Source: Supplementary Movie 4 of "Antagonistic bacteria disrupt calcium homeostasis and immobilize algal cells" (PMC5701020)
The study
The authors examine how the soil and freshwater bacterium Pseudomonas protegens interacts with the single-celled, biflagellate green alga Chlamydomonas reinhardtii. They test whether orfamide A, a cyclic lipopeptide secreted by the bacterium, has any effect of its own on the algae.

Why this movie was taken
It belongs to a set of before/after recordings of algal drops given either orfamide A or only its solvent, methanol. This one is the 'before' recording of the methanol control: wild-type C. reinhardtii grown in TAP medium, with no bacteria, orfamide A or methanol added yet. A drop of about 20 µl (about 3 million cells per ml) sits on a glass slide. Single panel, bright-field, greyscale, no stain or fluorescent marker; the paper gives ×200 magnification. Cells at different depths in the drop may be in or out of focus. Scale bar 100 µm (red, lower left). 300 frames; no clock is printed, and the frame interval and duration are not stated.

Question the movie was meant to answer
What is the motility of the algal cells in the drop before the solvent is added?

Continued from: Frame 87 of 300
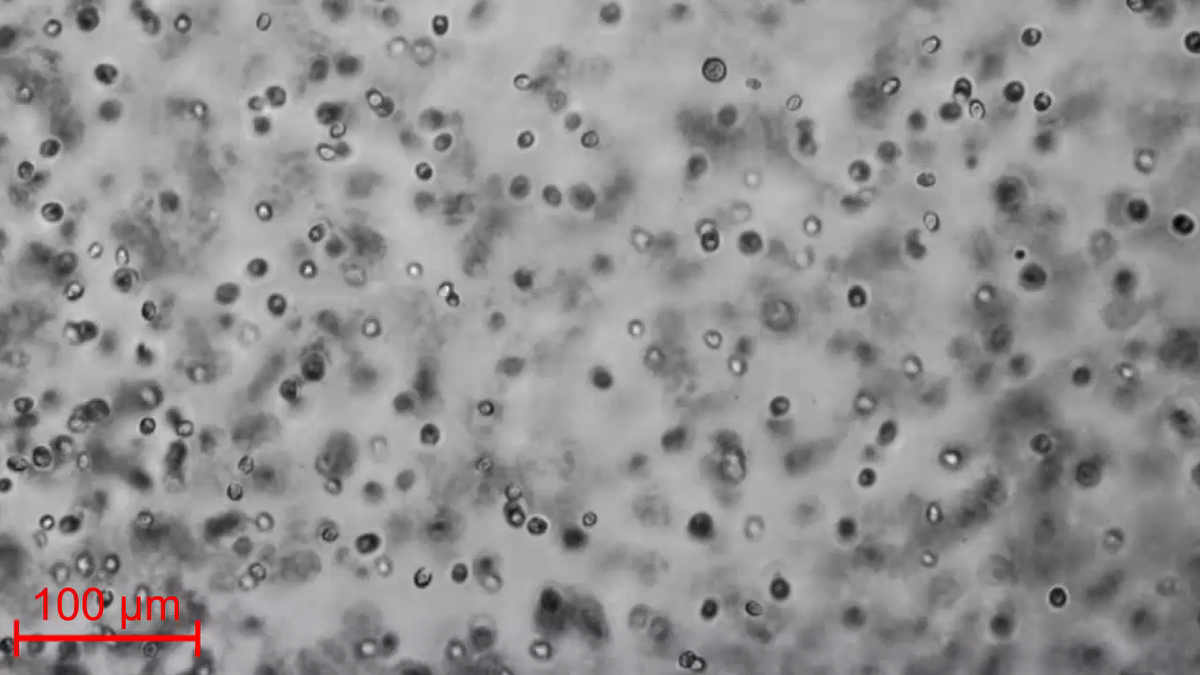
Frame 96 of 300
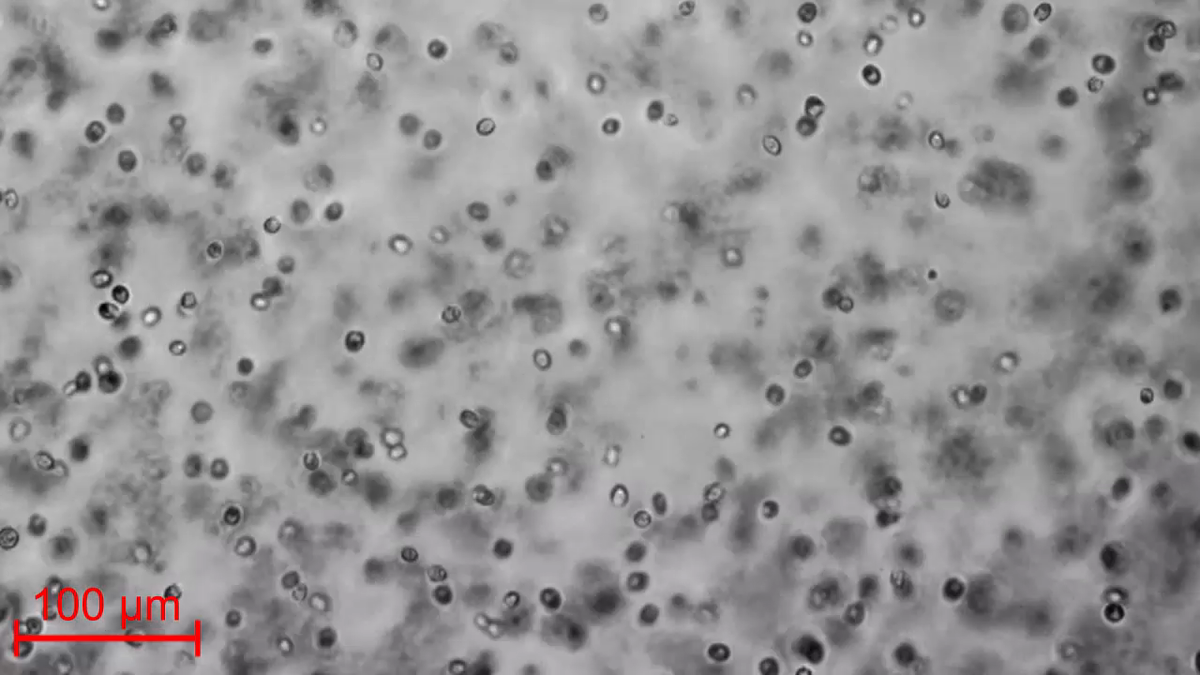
The algae keep swimming at their baseline through nine more frame steps, with no sign of collective stopping, sinking or lasting clumping. A dark speck right of centre, probably the tracer noted at frame 80, drifts steadily left and slightly down by about 50 µm, or 5–6 µm per step. The drop therefore still carries a slow, smooth current. The algae around the speck do not travel with it as a group: those that can be followed move about 16–17 µm per step relative to it, in all directions, as flagellar rowing predicts.

The small oval near the top drifts about 44 µm left and 22 µm down with the current, so it is debris or a cell that does not swim. The large round alga beside it probably continues down another 30 µm by frame 91, while changing focus, and is then lost. It crosses the drift slowly, which fits weak swimming, but whether it was nearing division remains untested.

A tight trio of in-focus cells lies at the left in frame 96 but is not recognisable one step earlier, which favours a chance encounter over unseparated siblings. In-focus outlines stay intact.

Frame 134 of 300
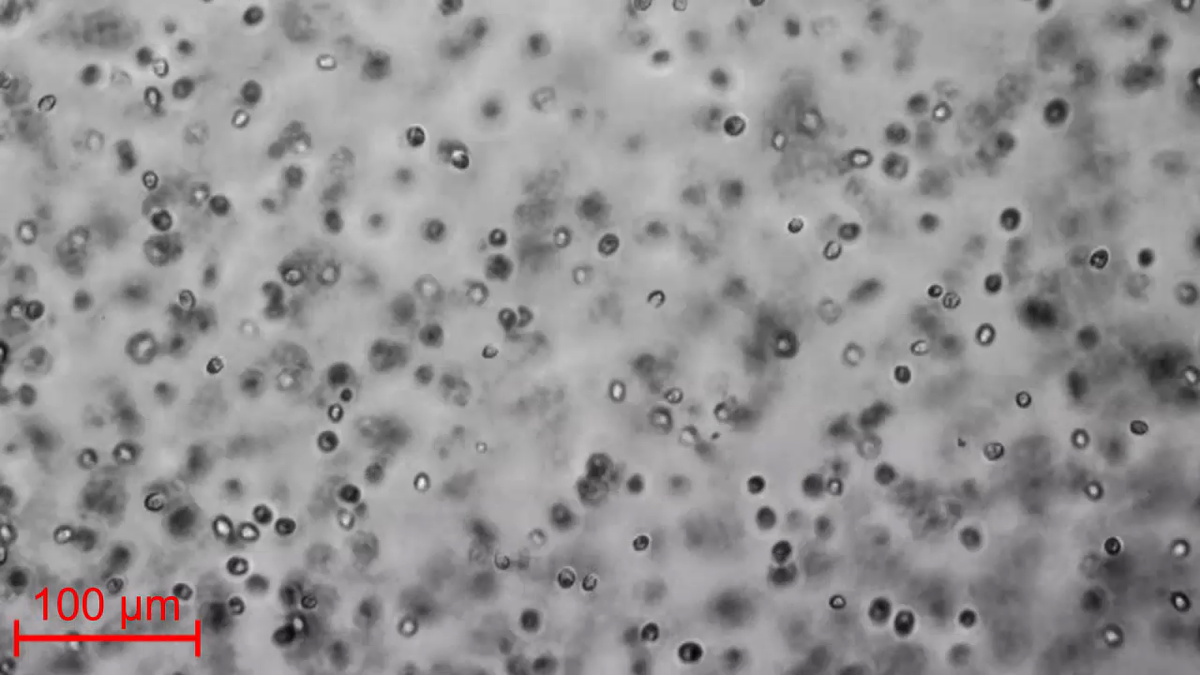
The algae keep swimming at their baseline through 38 more frame steps, with no visible sign of fatigue, settling or mass attachment while the drop sits on the slide. What looks like one dark speck, probably debris, enters at the right around frame 115 and by frame 134 has drifted about 110 µm left and 20 µm down, nearly 6 µm per step. Specks farther left drift faster, at 7–8 µm per step, so the current is uneven and a little stronger there.

The swimmers' pace has not changed with it. Nearly 150 followed path segments run at about 16 µm per step relative to the drift, in all directions, so flagellar rowing remains the likely cause. About 45 segments only follow the drift, and some belong to whole, intact algae. A dark clump at the lower left in frame 121 is gone by frame 128, and the loose row of cells there in frame 134 has no clear precursor, so these are probably chance encounters rather than lasting aggregates. In-focus outlines stay intact.

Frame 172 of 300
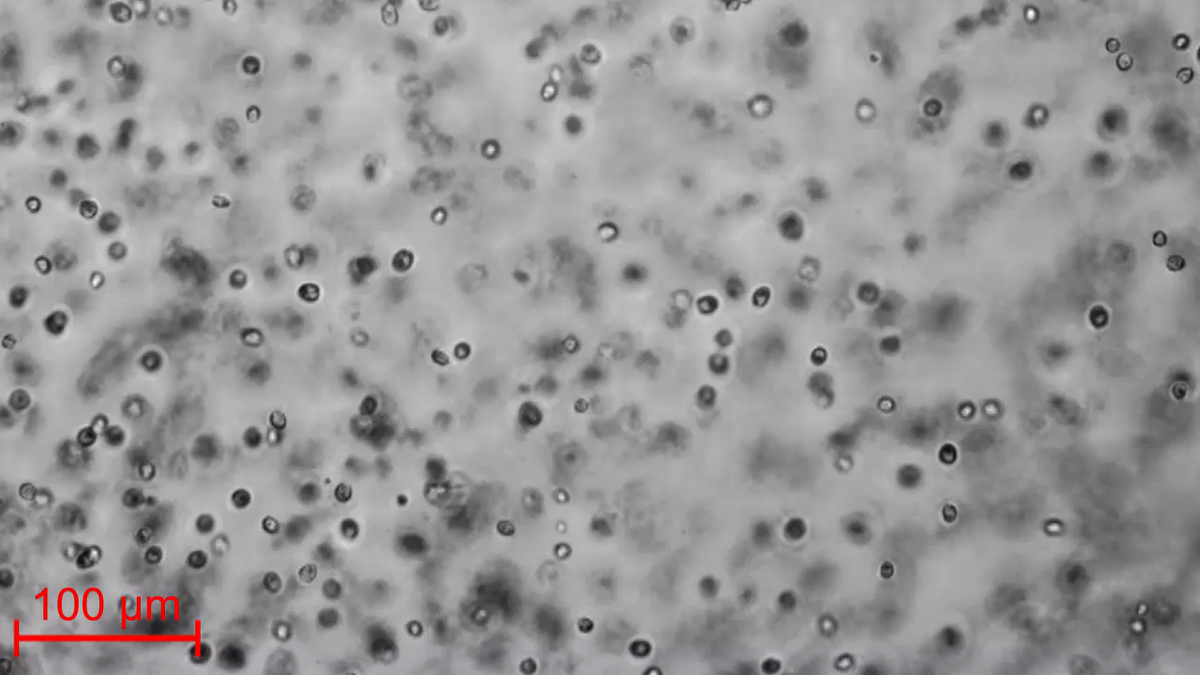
The algae keep swimming at their baseline through another 38 frame steps, so untreated cells still show no fatigue, mass settling or lasting attachment to the glass. About 150 followed path segments run at some 15 µm per step relative to the current, in all directions. The current is also similar. A speck near the top right, probably debris, drifts about 110 µm left over the last 19 steps, almost level and again close to 6 µm per step. What appears to be another, at the lower left, moves left at a similar pace between frames 140 and 147 but also sinks about 10–20 µm, supporting a drift whose direction varies across the drop.

Some whole algae move only with this drift, as expected for a non-swimming minority. The cell-rich lower left and sparser upper middle persist loosely. Uneven depth, a tilted focal plane or gentle flow could explain this as readily as directed swimming. Close pairs meet and part without telling whether any are daughters, so division remains untested. In-focus outlines stay intact.

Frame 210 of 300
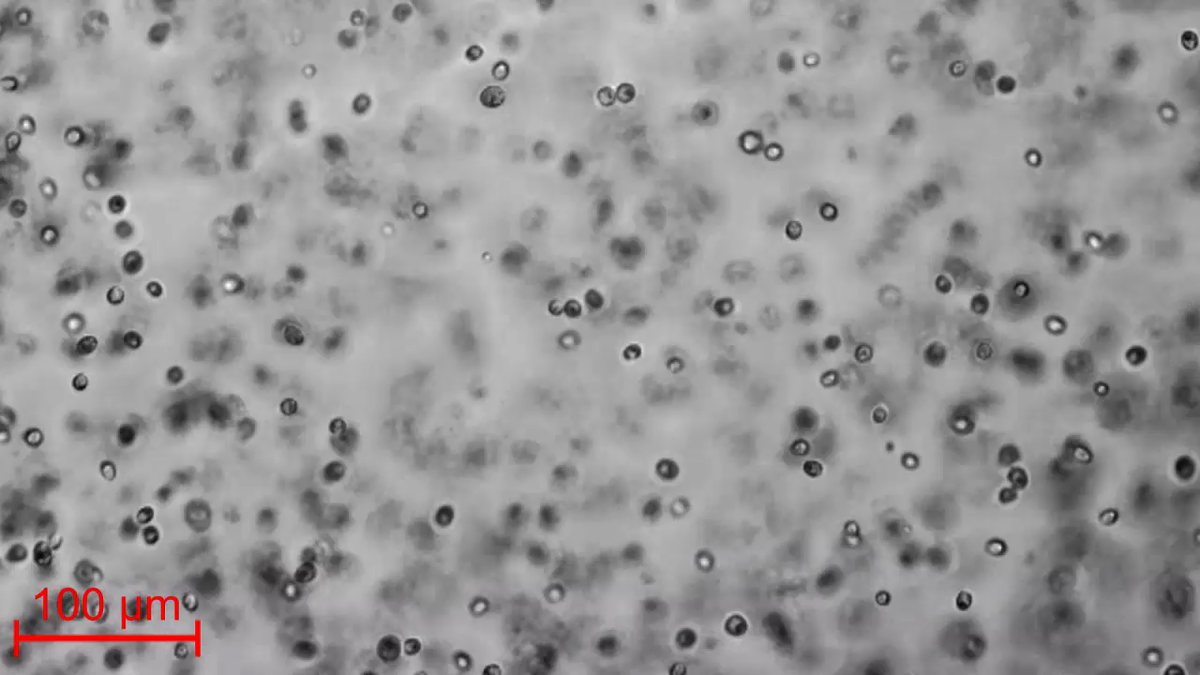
The algae keep swimming at their baseline through another 38 frame steps, so cells left undisturbed on the slide still show no mass stopping, settling or attachment. About 140 followed path segments run at 15–16 µm per step relative to the current. Headings cover all directions, but more point toward the top of the field than any other way. Light, flow or the choice of focal plane could cause such a bias. One intact oval alga entering at the right edge instead drifts steadily left and down at 4–5 µm per step, like the debris specks, and is probably not swimming.

A curved row of cells at the left in frame 178 is gone by frame 185, too brief for a stable aggregate. Touching cells in frame 210 include an upper pair about 13 and 9 µm across. They overlapped more fully one and two steps before, as cells passing at slightly different depths would, and sister cells are usually similar in size (PMC4841777), so chance contact is more likely. The lower-left bias in cell density is now weaker, with many cells at the right, which argues against steady directed accumulation. In-focus outlines stay intact.

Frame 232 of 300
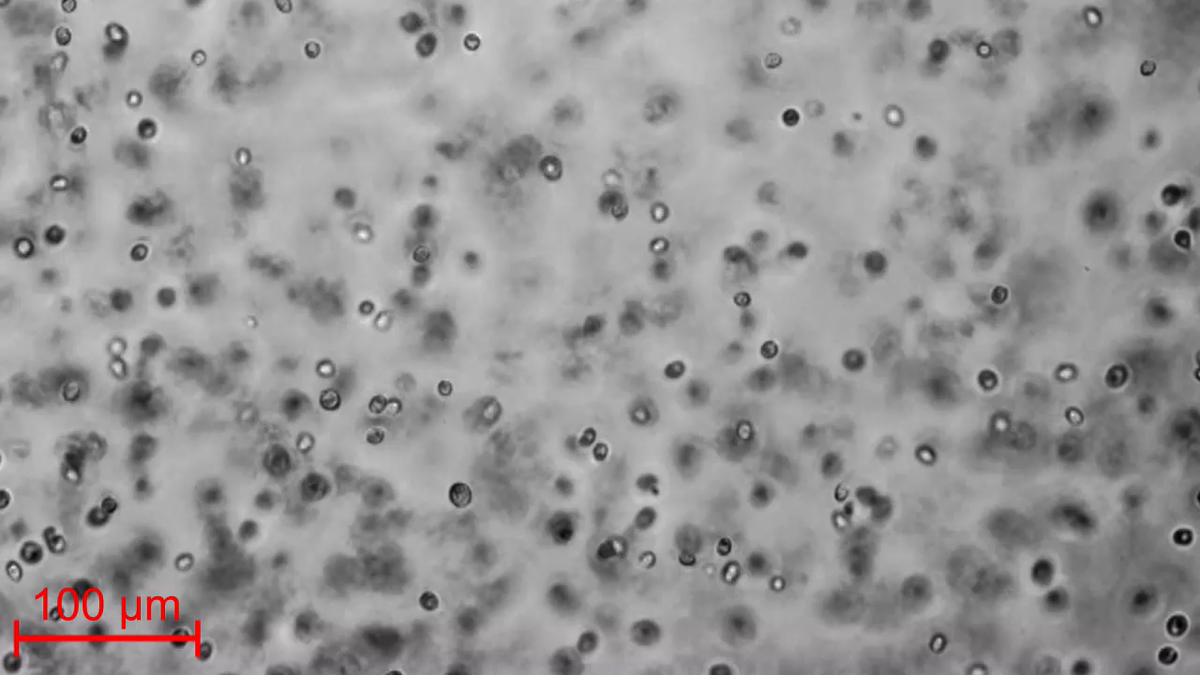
The algae keep swimming at their baseline through 22 more frame steps, and the current around them looks unchanged. What is probably the same tiny bright particle noted last time, now left of centre, has drifted about 130 µm left and 35 µm down. A dark speck in the lower middle also appears to travel about 130 µm left, but only 20 µm down. Both average close to 6 µm per step leftward, as in earlier stretches. The oval alga that entered at the right still drifts with such specks, showing no swimming of its own for some sixty steps. About a hundred other followed segments run at roughly 16 µm per step relative to the drift, in all directions, so flagellar rowing remains the likely cause.

Cells crowd the lower part of the drop again by frames 225–228, so the weakening of that bias at frame 210 was temporary. Such fluctuation fits uneven mixing better than steady phototaxis, though neither is tested here. A row of in-focus cells at the lower left in frame 225 breaks up by frame 228, unlike a stable aggregate. In-focus outlines stay intact.

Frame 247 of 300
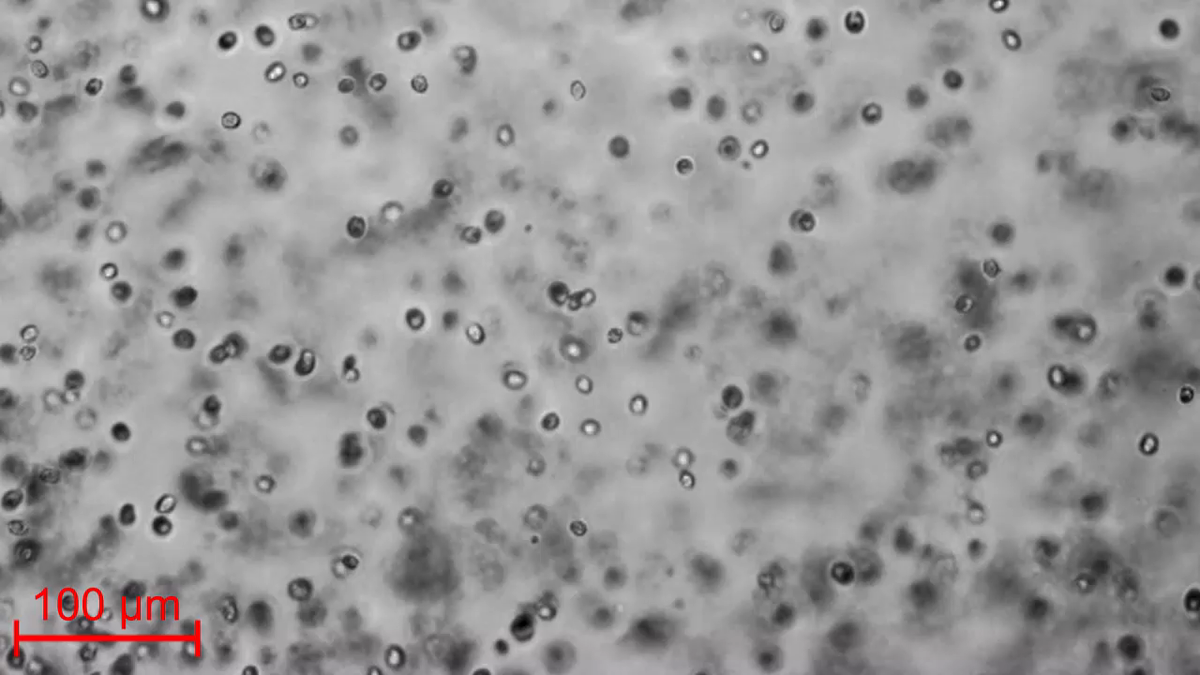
The algae keep swimming at their baseline, and one conspicuously slow cell or pair can now be followed. At the lower left, a notched, two-lobed object can be traced from frame 232 to 247 while travelling about 40 µm right and 10 µm up, some 3 µm per step. It turns as it goes, showing two lobes in most frames and a single rounded outline in a few, probably when seen end-on. It is probably two joined algae, perhaps daughters not yet freed from the mother wall, although a single bean-shaped cell is possible. If the local current matches the leftward drift, it advances about 7 µm per step through the water, less than half the roughly 16 µm of other swimmers. At least one partner must then be beating its flagella, and opposed or hindered strokes could explain the slow, tumbling progress.

What look like small specks in the middle of the drop and right of centre drift left and down at about 4 µm leftward per step, slower than the earlier 6, so the current has weakened. In-focus outlines stay intact, without mass stopping or attachment.

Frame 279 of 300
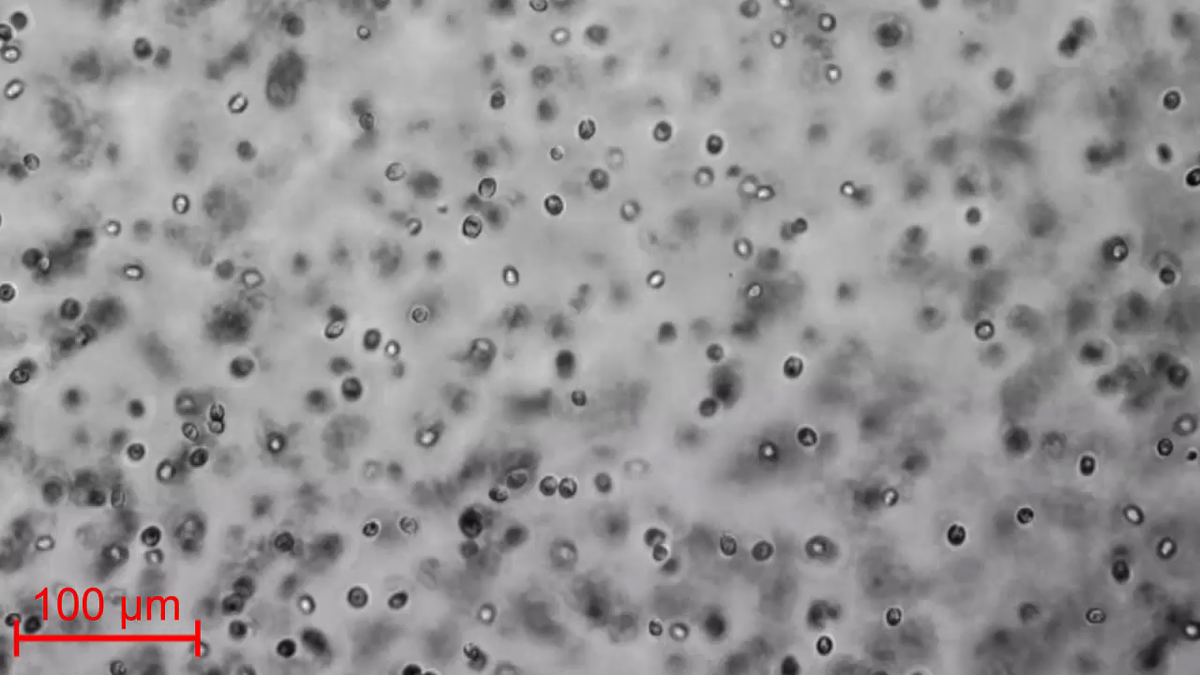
The algae keep swimming at their baseline through 32 more frame steps, so untreated cells near the end of the recording still show no mass stopping, settling or attachment. Nearly 150 followed path segments run at about 16 µm per step relative to the current, in all directions. What may be one tiny debris particle, right of centre, shifts about 85 µm left between frames 263 and 279, a little over 5 µm per step. An intact oval alga entering this stretch right of centre drifts left at about 4 µm per step throughout, probably without swimming.

The slow, two-lobed object can probably be followed to about frame 260, still moving rightward against the drift at 2–3 µm per step. It briefly touches a round neighbour around frames 249–251 and then leaves it, while its own lobes stay together as its outline turns. That persistence favours a joined pair over a chance contact. Whether its members are daughters, and whether they later part, stays unknown.

Dark clusters at the lower left in frames 258 and 268 are each gone by the next moment, unlike stable aggregates. In-focus outlines stay intact.

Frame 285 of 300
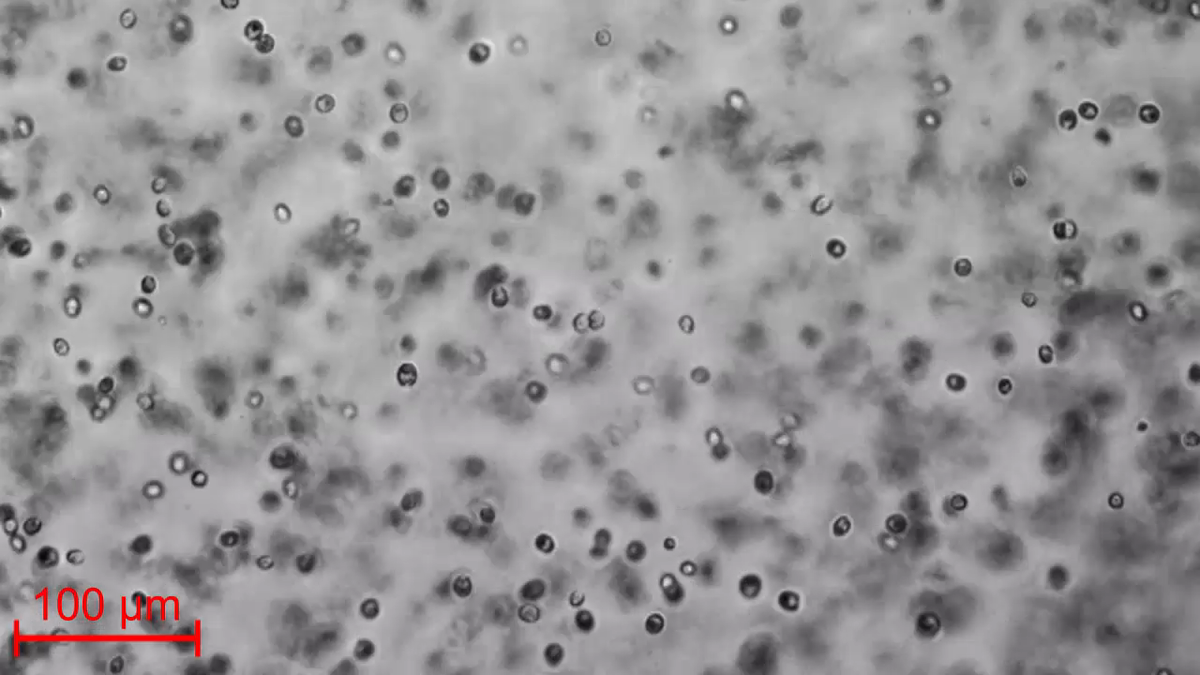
The algae keep swimming at their baseline, and one of the short frame steps shows neighbours at the left of the drop parting. Between frames 283 and 284, a tiny particle there drifts only about 3 µm left. Around it, one alga moves about 11 µm, mostly upward, while two others move roughly 10–14 µm left and downward. Flow is unlikely to split such close neighbours, so flagellar rowing probably drives them.

A dark speck near the right edge, probably debris or a small non-swimming cell, shares this short step. Every third step of the recording is short in this way, so uneven frame timing explains it better than slower beating. Over all six steps the speck drifts about 28 µm left and 16 µm up. The leftward pace is unchanged, but the upward component differs from the level or downward drift of most earlier tracers, so the current's direction still varies.

In-focus outlines stay intact, without mass stopping or attachment.

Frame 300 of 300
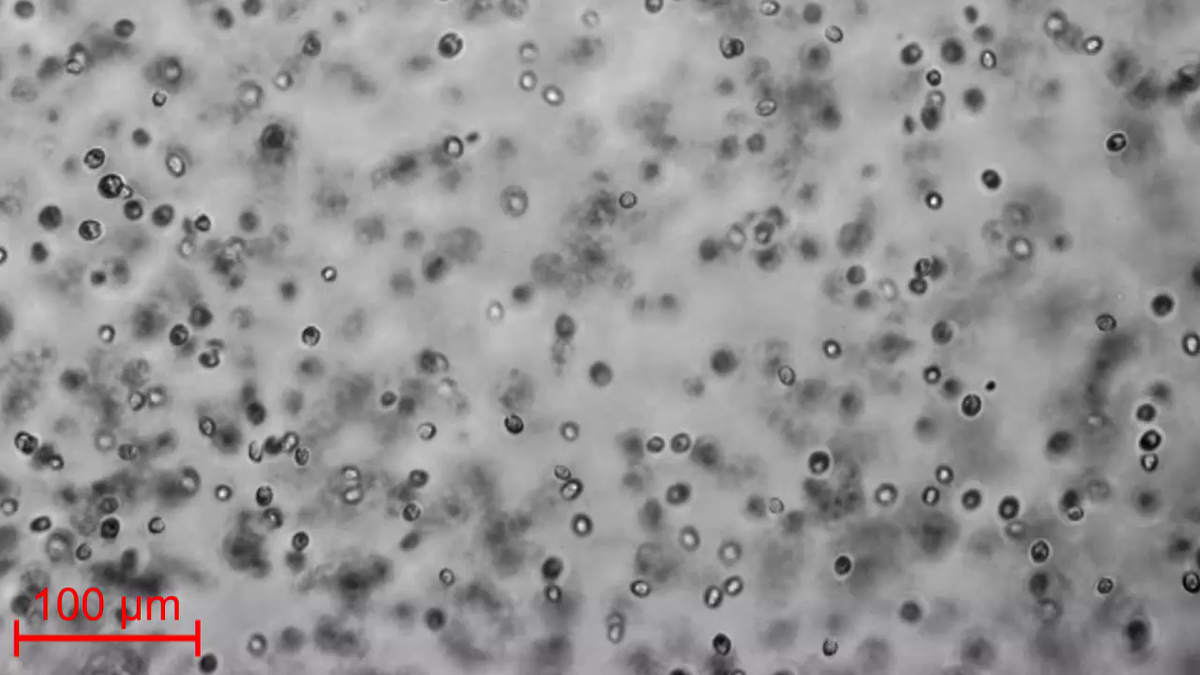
The algae are still swimming at their baseline when the recording ends, so untreated wild-type cells stay motile on the slide throughout, with no visible mass stopping, settling, clumping or lysis. Over these last 15 frame steps, what looks like the dark speck near the right edge drifts about 83 µm left, or 5–6 µm per step. Its upward motion, about 18 µm by frame 290, then nearly levels off, so the current's direction also changes along one particle's path. Some 55 followed path segments run at about 16–17 µm per step relative to this drift, as fast as in the early frames, so flagellar rowing shows no decline. One intact alga at the right only drifts left with the debris.

A tight trio at the left in frame 293 and a short row at the lower left in frame 297 are each gone by the next sampled moment, probably chance encounters.

This gives the control its starting point: a predominantly motile population with a small non-swimming minority that does not visibly grow. Absolute speed and any methanol effect remain untested here.

